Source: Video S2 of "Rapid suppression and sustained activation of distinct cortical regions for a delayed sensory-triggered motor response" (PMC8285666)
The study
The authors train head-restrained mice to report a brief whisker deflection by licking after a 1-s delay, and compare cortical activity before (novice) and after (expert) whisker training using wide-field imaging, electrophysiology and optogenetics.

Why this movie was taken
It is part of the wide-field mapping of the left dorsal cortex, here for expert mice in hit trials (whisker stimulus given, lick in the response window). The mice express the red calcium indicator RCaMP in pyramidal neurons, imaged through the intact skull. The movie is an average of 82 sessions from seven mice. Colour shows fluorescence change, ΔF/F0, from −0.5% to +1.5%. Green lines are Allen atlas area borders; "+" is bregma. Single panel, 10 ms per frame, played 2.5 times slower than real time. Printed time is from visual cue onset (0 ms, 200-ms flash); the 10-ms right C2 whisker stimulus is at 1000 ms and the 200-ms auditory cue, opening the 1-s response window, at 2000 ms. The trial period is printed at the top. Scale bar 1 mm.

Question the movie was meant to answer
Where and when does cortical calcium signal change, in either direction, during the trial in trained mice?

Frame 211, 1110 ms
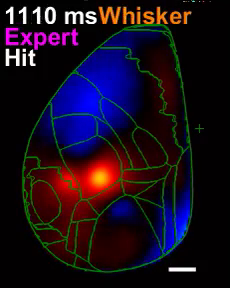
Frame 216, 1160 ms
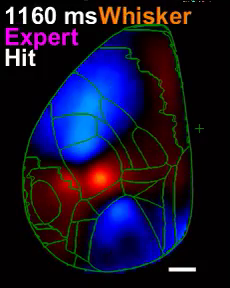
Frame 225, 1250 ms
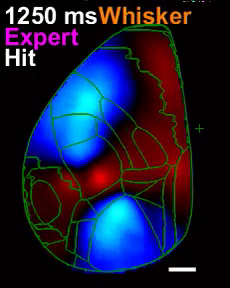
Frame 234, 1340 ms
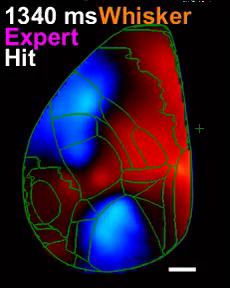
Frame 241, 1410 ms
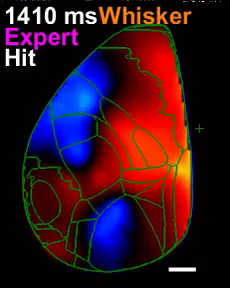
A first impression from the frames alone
The orofacial decrease has two lobes that recover in different ways, suggesting two processes. Frames: the decrease looks continuous at 1160-1250 ms, but by 1480-1510 ms a separate rounded lobe remains in anterolateral barrel cortex beside the mouth lobe. At 1560 ms the barrel lobe is back near reference while lateral mouth cortex is still negative. After 1630 ms the order flips: mouth and nose cortex rise, and the barrel site stays the low point. One suppression with one time constant would not swap ranks. Inference: the barrel lobe may be surround inhibition or weak later drive around the stimulated column, and the mouth lobe a task-related motor suppression.

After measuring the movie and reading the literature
Barrel dip is part of one mouth-region decrease
In the averaged movie of trained mice, the brief activity drop over mouth and nose cortex has a small outlying spot in whisker cortex, and its different recovery in hit trials is explained well by an uneven later rise without needing a second suppression.

First, the limits. The first reader's decisive tests, a different stimulated whisker and passive stimulation, are not in the available movies, and grand averages give no session error. My two-component account holds in the expert-hit movie, 1 of 4; it did not transfer well to the other 3.

When a trained mouse feels a whisker tap and must wait to lick, cortex representing mouth and nose briefly goes quiet, then most of dorsal cortex ramps up. The first reader saw the quiet zone split into a mouth lobe and a barrel-cortex lobe with different recoveries, and proposed two suppressions.

The split is seen. A minimum in barrel cortex, about 1.4 mm from the stimulated column, is present from 1300 to 1560 ms beside the frontal one. The rank change is half right. The barrel site drops below nose, frontal and medial mouth cortex (3 of 5 regions), but moves above lateral mouth and the anterolateral edge (2 of 5). It ends as a local, not the overall, low point.

In expert hits, one suppression plus one rise is enough. Two components explain 99.77% of variance, and components learned away from the barrel field predict 866 held-out pixels at R2 0.988. The rise is strong in nose and frontal cortex, weaker at the barrel site and weakest laterally, which is enough to reorder them. Novice-hit lick onset shows a similar gradient (r about 0.9). In quiet hits the decrease looks like one zone without a barrel lobe (by eye, one time window).

Surround inhibition is disfavoured: novice hits have a similar column response but almost no barrel dip, and correct rejections, with no whisker stimulus, show the same shape after the tone (by eye). Weak inhibition masked by excitation in novices remains possible. The dip and the late dark spot survive tdTomato subtraction.

Against this reading, in expert misses the held-out barrel trace is fitted at only R2 0.744, and the site stays 0.036% low at 1480-1670 ms. That is within pre-cue drift relative to frontal cortex but outside it relative to nose cortex. A small separate barrel component in misses cannot be excluded.

The paper reports the orofacial suppression and the movement-linked rise and plots both maps. It does not separate lobes or discuss recovery order. What is left as new is a measured detail of a reported result. The mechanism is untested; two suppressions are not supported.

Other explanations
1. Surround inhibition around the C2 column (about 10%). For: the lobe adjoins the column; a weak nose-cortex dip exists in both novice movies (-0.06 and -0.12% at 1160 ms). Against: column response is similar in novice and expert hits (0.93, 0.96%) but the barrel dip is -0.005 versus -0.255%; Fig 4D correct rejections, with no whisker stimulus, show the same shape past the nose border by eye. Missing: passive and other-whisker stimulation. Column spread (about 0.07%) could hide inhibition in novices.
2. A separate, slower barrel process (about 12%). For: in expert misses the barrel site stays 0.036% below both frontal and nose cortex at 1480-1670 ms relative to before the whisker stimulus; adding a third component raises held-out barrel R2 from 0.744 to 0.851 there and from 0.993 to 0.996 in hits. Against: for barrel minus frontal, pre-cue baseline differences span -0.043 to 0.062%, so -0.036 is inside drift; for barrel minus nose they span 0.002 to 0.053%, so it is OUTSIDE drift in that pair. In hits the third component lies on the rim facing the column.
3. Haemodynamics or display (about 5%). tdTomato at 1250 ms is near zero over orofacial cortex and lowest over visual cortex, and the dip and the late dark barrel spot survive subtraction (Fig S3A, a check, by eye). The late rise does contain some haemodynamic signal.
4. Mixing of quiet and moving trials: compatible with the best explanation, not a rival cause.

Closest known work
Nearest: PMC8285666 (opened, source): same suppression and movement-linked rise, same maps; left as new is only the measured recovery order and the two-component fit. PMC9187120 (opened, passages): same recordings, decrease of RS and FS units in tjM1 of experts, stronger in correct rejections; no wide-field maps in passages read, no barrel dip. PMC13346651 (opened, passages): whisker task with context, a cluster with decreased delay firing; no lobes. PMC13313688 (opened, passages): wide-field whisker task, activity reaching orofacial cortex; no two-lobed decrease in passages read. PMC6859494 (abstract only): detection without delay, tjM1 licking activity. PMC3389675 (abstract only): review of surround suppression in barrel cortex.

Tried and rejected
Fall of the barrel site below lateral mouth: does not occur; the order goes the other way. Scaling the frontal trace alone (1120-1560 ms): barrel R2 0.964, lateral mouth -0.07; adding the trunk/limb rise gives 0.974 and 0.973; adding the column trace gives barrel 0.979. Frozen expert-hit components on other movies: poor (0.835, 0.880, 0.482), so the model is not generalised. Third component at the lobe: not found in hits, cannot be excluded in misses. My earlier value of about 0.05% for slow recovery did not use each site's pre-whisker level; it is 0.036%. Cannot be run here: other whisker, passive stimulation, per-session statistics. Searches found no report of two-lobed recovery.

